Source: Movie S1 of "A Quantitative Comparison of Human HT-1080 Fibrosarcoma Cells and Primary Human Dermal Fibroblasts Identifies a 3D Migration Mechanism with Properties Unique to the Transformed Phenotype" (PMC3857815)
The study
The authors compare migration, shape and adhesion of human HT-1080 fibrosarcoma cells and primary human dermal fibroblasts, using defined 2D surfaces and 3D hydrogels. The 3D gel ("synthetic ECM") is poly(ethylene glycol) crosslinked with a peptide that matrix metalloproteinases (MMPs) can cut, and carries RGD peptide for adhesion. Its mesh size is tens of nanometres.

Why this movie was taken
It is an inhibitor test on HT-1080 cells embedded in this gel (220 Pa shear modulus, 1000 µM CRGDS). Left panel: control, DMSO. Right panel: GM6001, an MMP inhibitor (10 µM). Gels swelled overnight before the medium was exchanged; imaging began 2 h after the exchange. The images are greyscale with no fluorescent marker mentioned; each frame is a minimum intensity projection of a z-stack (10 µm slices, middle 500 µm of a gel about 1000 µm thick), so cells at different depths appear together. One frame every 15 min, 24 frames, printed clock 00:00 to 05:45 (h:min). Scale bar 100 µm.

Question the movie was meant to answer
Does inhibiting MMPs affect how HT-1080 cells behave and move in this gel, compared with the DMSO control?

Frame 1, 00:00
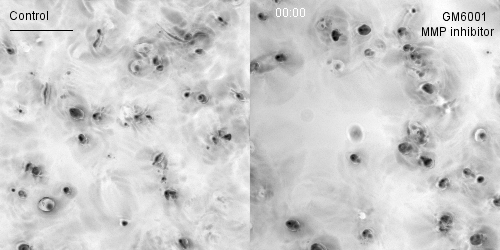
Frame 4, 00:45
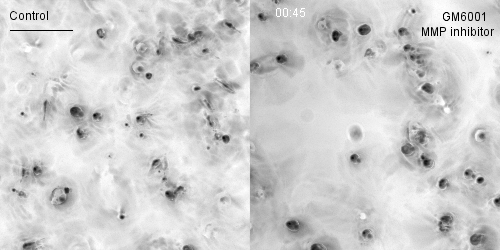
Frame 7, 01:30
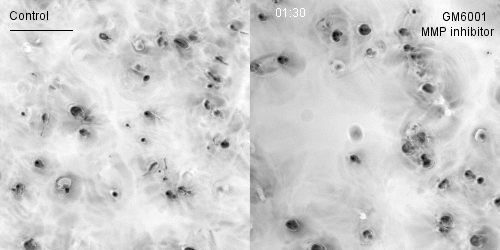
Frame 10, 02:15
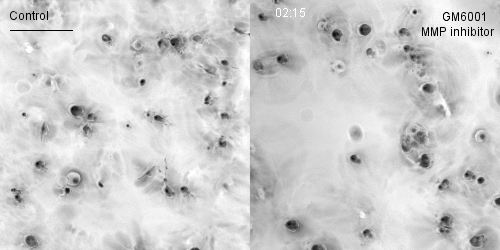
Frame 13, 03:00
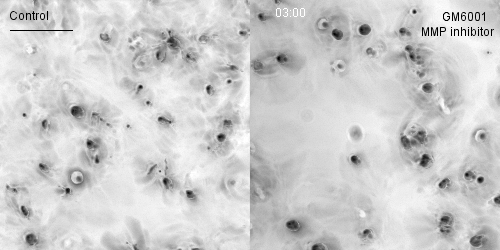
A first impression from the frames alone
One small cell makes an unusually long, persistent run and moves into the place a larger neighbour has just left. Linked across all frames, the separate small-cell moves in the notes look like one journey of roughly 150-170 µm in a little over 4 h, with only a gentle curve. Other control cells step, stall or reverse. Around 03:00-03:45 it meets a trio member coming the opposite way. The two sit side by side and separate, and the small cell then occupies about the spot the larger cell has vacated before reaching the next trio member. Inference: the larger cell may have left an opened tunnel that the small cell enters, so two cells exchange places along one track. Its small size may also mean it has to cut less gel per distance. Identity during the close pass is likely but not certain at 15 min intervals.

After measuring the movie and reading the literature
Small tumour cell's straight run past a neighbour
One unusually small tumour cell crawled about 150 µm almost straight through a gel in four hours, touched and passed a larger cell in the flattened image, and briefly lay where that cell had been 60-90 minutes earlier; this was seen once, and the movie cannot show whether it used the other cell's tunnel.

The decisive tests are missing: depth, gel integrity and a nuclear label are not in this movie. What follows is one cell and one pass.

The first reader's description holds up. In the control panel one compact, unusually small cell can be followed from frame 1 to frame 17, from below the bright patch to the left-hand trio. It covers 163 µm of path and 152 µm net in 4 h, a directionality of 0.93 at 41 µm/h. It is stop-and-go, with steps of 3-17 µm, all forward. Drift is a few pixels against about 96, and 0 of 32 inhibitor-panel tracks exceed 15 µm net.

At about 03:15-03:30 it meets a larger trio cell coming the other way. They look unequal throughout and separate as 38 and 76 pixels, so an identity swap is unlikely. The small cell then lies 1.3-1.7 µm from the larger cell's earlier path, at places held 60-90 min before, for two frames. By frame 18 it has left that path and cannot be resolved from the third trio cell.

How unusual is the run? The speed is the published average; the directionality is well above the published mean of about 0.70. Four-hour runs of at least 140 µm and 0.90 directionality occur in 3 of 55 tracks: this cell and two in the softer gel of Movie S15. At this stiffness it is 1 of 33. A random walk with the published persistence gives such straightness in about 18% of tracks. So it is a tail case rather than a new behaviour. Small size did not consistently predict speed: it did in this panel and among six S10 cells, but not in S4 or S15.

Did it use a tunnel? The movie cannot tell. For: the turn onto the old path and the close match. Against: two frames, no speeding up, and early departure. A turning model reproduces the overlap in 3-24% of runs depending on start and spread. Re-entry of neighbours' paths is close to a rotated-track null in S4 and S15, with a slight, non-decisive excess in S1, which includes this preselected pair, and S10.

The best account is the straight tail of ordinary migration, by a small cell or possibly one of the motile anucleate fragments the paper describes, ending in a close pass. Contact deflection or simply different depths are both open. HT1080 migration along preformed tracks is already known in collagen. What would be new, exchange along a freshly cut track in a nanoporous gel, is untested.

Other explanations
These are not mutually exclusive; 2 and 3 are sub-cases of the main explanation, and 5 concerns identity only.
1) Tunnel reuse: small cell enters gel already cut by the larger (about 15%). For: 1.3-1.7 µm match with 60-90 min lag and a leftward turn onto that path. Against: two frames only; no speeding up (13.4 then 8.4 µm per step, against 11-15 µm in the steps before); off the path by f18. Path-reuse pairs against rotated tracks: S1 5 vs 2.7±1.4 (4 without the preselected pair), S4 1 vs 0.8, S10 1 vs 0.2, S15 0 vs 0.6: slight excess in S1 and S10, not decisive.
2) Contact deflection (about 30%): the larger cell stalls just as they meet and the smaller goes round it. One event; cannot be separated from chance.
3) Different depths, no interaction (about 35%): untestable in a minimum projection.
4) Identity swap at the pass (<5%): against it, both sizes would have to switch.
5) Anucleate fragment ("IMMP") rather than a whole cell (about 25%): about 8-9 µm across by area; the paper reports about 6% fragmenting at this RGD dose, mostly unconfirmed by DAPI, and Movie S17 shows one moving persistently. Against: no parent split seen, no nuclear stain.
6) Small cells are faster or straighter: area vs speed rho -0.49, p 0.03 (S1, 19 movers, includes this cell); -0.99 (S10, only 6 movers); 0.08 (S4); -0.06 (S15). Area vs DTO/TD is not significant in any of 4. Inconsistent, so not supported.

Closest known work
Nearest: PMC9110550 (opened, passages): HT1080 cells in laser-cut collagen microtracks move faster than in random collagen (0.5-0.7 vs 0.3 µm/min), singly or in groups; it states that proteolytic cells can leave a path matching cell size. Left as new: only a possible two-cell exchange along a cell-made track in a nanoporous PEG gel, which is untested here.
PMC3857815 (source, opened, passages and figures): same cells and gel, persistence quantified, fragments reported; the pass is not described.
PMC8956187 (opened, passages): HT-1080 persistence in collagen reinforced by own fibre remodelling; paths mostly distinct with occasional short overlaps. Differs: fibrillar matrix.
PMC10980809 (opened, passages): preformed microinterfaces in hydrogels speed 3D migration. Differs: engineered.
PMC10729874 (opened, passages): confinement in microtracks primes faster migration. Differs: moulded tracks.

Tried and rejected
First multi-movie tracker run gave no output; rerun as a check. The first path-reuse count (S1 5 vs 4.0±1.5, S4 1 vs 0.9, S10 1 vs 0.3, S15 1 vs 1.2) missed the pair in question, so it was repeated with line segments and hand-checked tracks, which detects it. At the wider 3 px radius: S1 7 vs 4.8±1.9, S4 1 vs 1.0, S10 1 vs 0.3, S15 1 vs 1.1. Brightness along the route before and after arrival showed no consistent lasting change, so it cannot say whether gel was already cut. My earlier statement that comparable runs occur in 3 of 3 movies was too broad and is withdrawn: S4's longest track looks doubtful on overlay (a dark cell remains behind on the track in the last frame) and S10's straightest run covers only 95 µm in 4 h. The automatic tracker can swap neighbours in crowds; only one S15 run was checked by eye. S10 was assumed to have the same µm/px. The bright patch near the start is unexplained.

